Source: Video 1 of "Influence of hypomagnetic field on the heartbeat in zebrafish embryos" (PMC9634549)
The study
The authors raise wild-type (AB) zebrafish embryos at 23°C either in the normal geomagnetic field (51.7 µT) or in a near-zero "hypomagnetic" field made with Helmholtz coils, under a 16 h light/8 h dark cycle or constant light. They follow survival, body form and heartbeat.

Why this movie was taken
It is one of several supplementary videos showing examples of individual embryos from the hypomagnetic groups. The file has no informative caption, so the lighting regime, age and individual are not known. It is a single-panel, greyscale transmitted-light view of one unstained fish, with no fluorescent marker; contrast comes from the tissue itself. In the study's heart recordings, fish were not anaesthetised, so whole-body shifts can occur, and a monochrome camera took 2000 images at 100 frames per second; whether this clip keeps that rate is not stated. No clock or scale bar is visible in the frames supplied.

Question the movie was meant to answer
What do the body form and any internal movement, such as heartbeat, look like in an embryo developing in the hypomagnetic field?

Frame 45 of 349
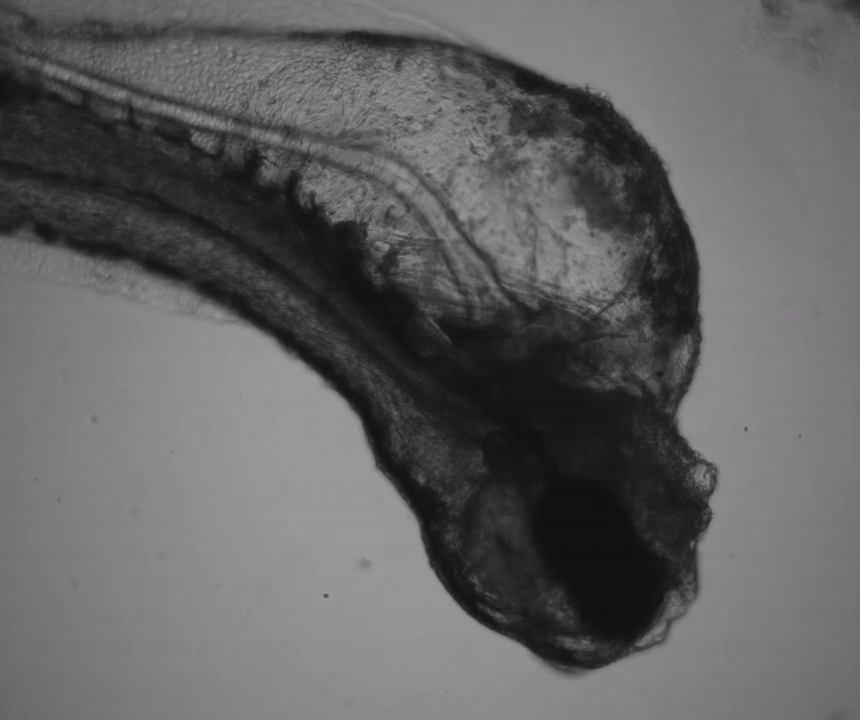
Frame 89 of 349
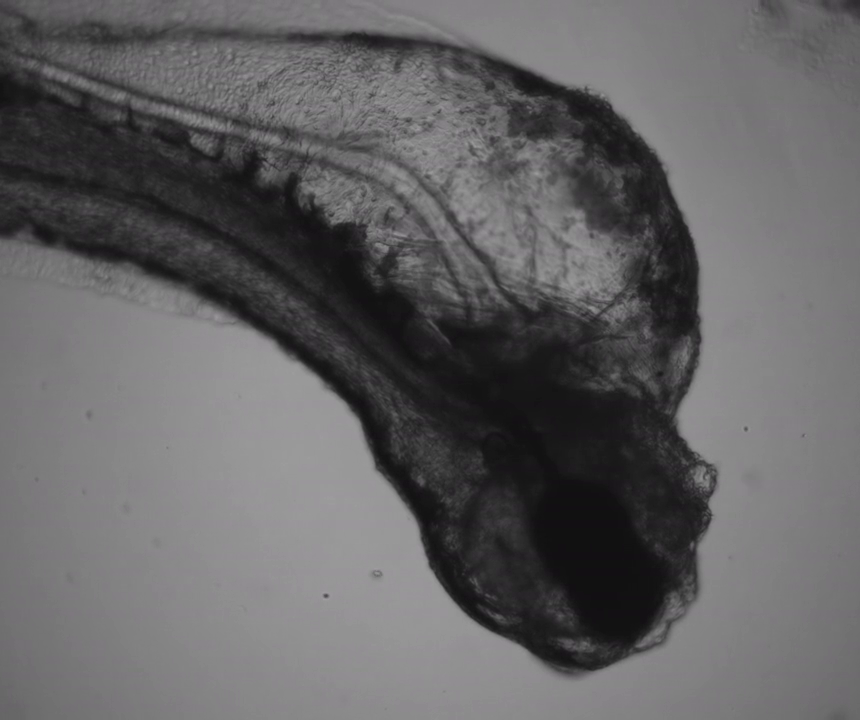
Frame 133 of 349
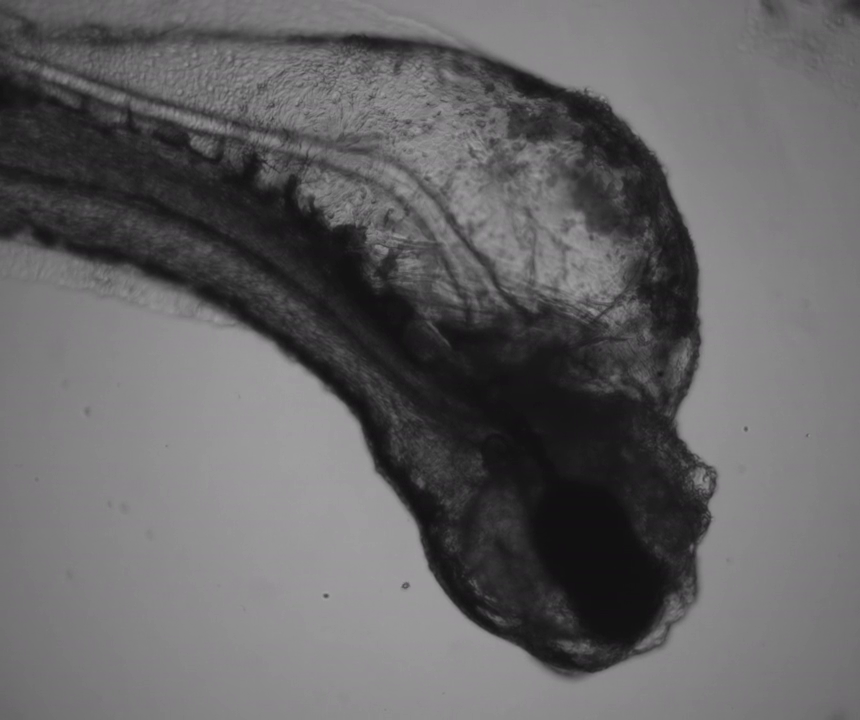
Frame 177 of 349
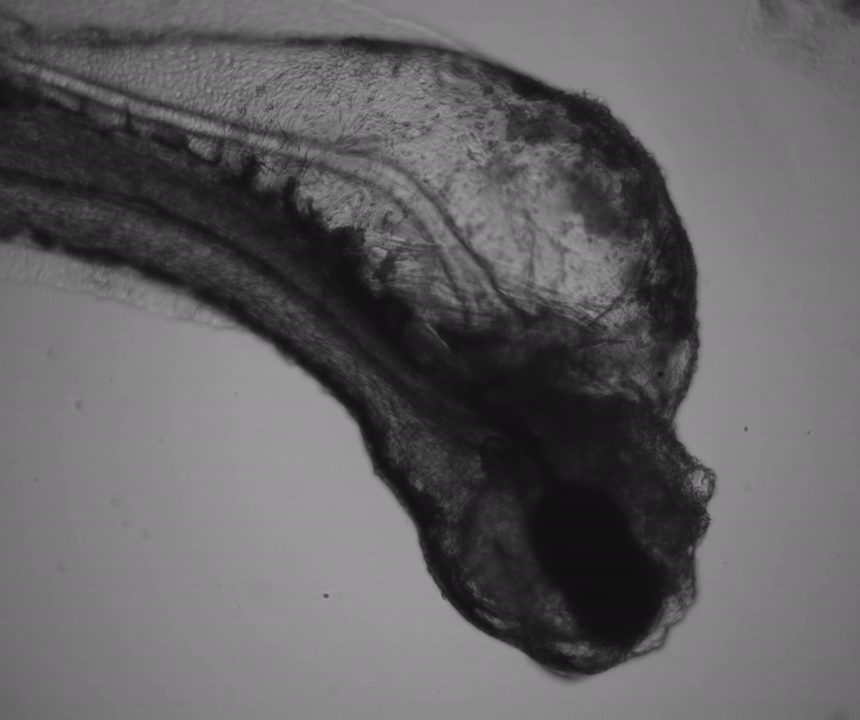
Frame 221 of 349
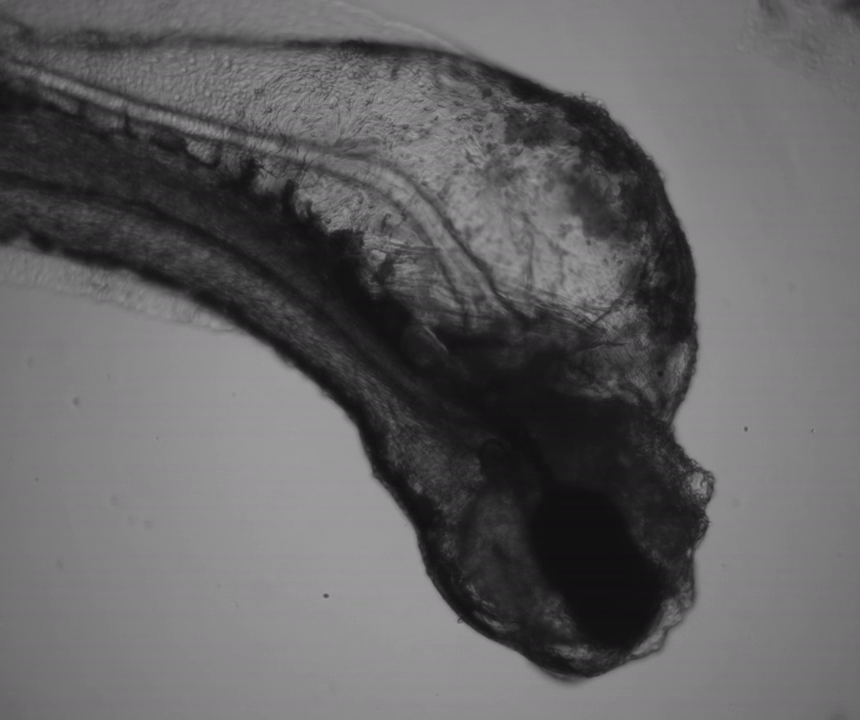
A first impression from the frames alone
Steady pacemaking without visible blood flow. Full-rate notes record sixteen twitches of the heart wall, 21 to 23 frames apart with none missed. No stream of blood cells appears in the trunk, the gut-like tube or the strands. The background does not explain a regular rhythm without visible circulation. Inference: pacemaker and conduction survived while output failed. Few red cells, or dense trunk tissue hiding slow flow, would look the same. Edema may be the result of low output, or may itself hamper filling.

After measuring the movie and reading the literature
Swollen fish's heart beats without visible blood flow
In one badly swollen zebrafish raised in a near-zero magnetic field, a small patch of heart beats regularly but no moving blood can be seen in view, whereas blood is seen streaming in all three other abnormal fish from the same study, although thick tissue and video compression could still hide a faint flow.

What cannot be tested comes first. One clip without a control gives no stroke volume, red-cell number, chamber-to-chamber conduction or cause of swelling, and cannot connect anything to the magnetic field. One test also went against a firm conclusion: if real vessel flow is inserted into this movie, blurred and compressed again, it vanishes.

What is seen is clear. The heart of this swollen fish keeps time: 15 complete beats, 14 intervals of 21 to 23 frames, none missed, and a sixteenth starting on the last frame. The motion is local, whereas the drift is smooth and moves the whole body.

No blood is seen moving. Of four fish filmed, this is the only one without visible flow; the other three, also offered as abnormal, show it. In those three, 2 to 5% of body pixels outside the heart flicker by more than 3%; here 0 of 61,048 do. In equally dark tissue the strongest flicker is 1.8% here and 6 to 10% in the others. A second test looked for streaks travelling along lines. Videos 2 and 3 each gave two strong streams in opposite directions, as an artery and a vein would, and Video 4 a weaker pair. None of 47 lines over Video 1's trunk and cavity passed 0.13, which is about the off-vessel level. Video 3's flow, inserted into the decoded frames, is found even at 15% strength, or blurred and ten times slower.

The limit is what the camera and codec may have lost before decoding. Defocused, re-compressed copies of the other fish also lose their signal. Yet those fish passed through publication with flow intact and similar background noise. I therefore put real absence or great reduction of red-cell flow in view at about 65%, and low cardiac output as its reason at about 45%.

The heart gives mixed support. Its moving area is two to six times smaller at a 3% threshold, but at 10% it equals that of Video 4, whose blood flows. Dark tissue may hide part of it. Pacemaking persists; surviving conduction is untested, because only one moving patch is resolved.

The paper presents these videos only as abnormal embryos and does not discuss circulation in them; both figures and the supplement show method, survival and heart rates. The nearest known result is PCB126 poisoning, with edema and failing circulation at unchanged heart rate. Video 1 is one new example of that known pattern. Its modest value is a caution: heart rate alone would not show this difference.

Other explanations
(1) Flow hidden by thick or defocused trunk plus compression: about 35%. For: inserted blurred flow disappears after re-compression; defocused and re-compressed controls lose their signal. Against: equally dark tissue in three fish shows flow after the paper's own compression, Video 1 keeps comparable median noise, and the clear cavity shows no stream either. (2) Plasma flows but red cells are nearly absent: about 20%, inside the 65%; untestable here. (3) Beat is drift or compression artefact: under 1%; it is local while the drift is smooth. (4) Fish close to death: compatible, age and outcome not given, untestable. (5) Hypomagnetic field as cause: untestable from one fish without a control movie.

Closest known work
Nearest: PMC6429282 (opened). PCB126-treated zebrafish have pericardial edema, circulatory failure and fewer red cells in the caudal aorta with unaltered heart rate; some had a contracting ventricle with no blood passing through. Same: beat kept, flow lost, edema. Differs: chemical cause, groups measured, known frame rate. PMC3197495 (opened): beta-lapachone embryos with pericardial and yolk edema and few or no circulating red cells, but with a slow irregular beat. PMC9634549 (source, opened): same movie, circulation not discussed. PMC5004616, PMC10740674 and PMC5487043 were seen only as search results, not opened. Two searches for hypomagnetic edema or cardiovascular malformation in fish gave no other report of lost circulation; the source cites cardiovascular malformation in hypomagnetic quail. Left as new: only that one fish in this exposure shows the pattern and three others do not.

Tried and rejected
Rhythm from drift or compression: rejected. Darkness alone hiding flow: not supported. Blur plus compression hiding flow: NOT rejected. Slow flow: no line found; a 10-times slower blurred insert is detected without re-compression (0.43), but a 30-times slower sharp one gives only 1.7-fold contrast. Beat-locked motion outside the heart: none seen in Video 1, but vessels in Videos 3 and 4 are barely beat-locked either, so this is not evidence of absent flow. Patch near half-res (212, 80): raw crops show tissue drifting, no moving cell identified. First vessel trace fitted poorly (residual 6.7 px) and was redone (0.36 px). Withdrawn: a line in my first draft giving 30-fold-slow blurred detection as measured beyond 1.13-fold. Beats per minute: abandoned, no frame rate.

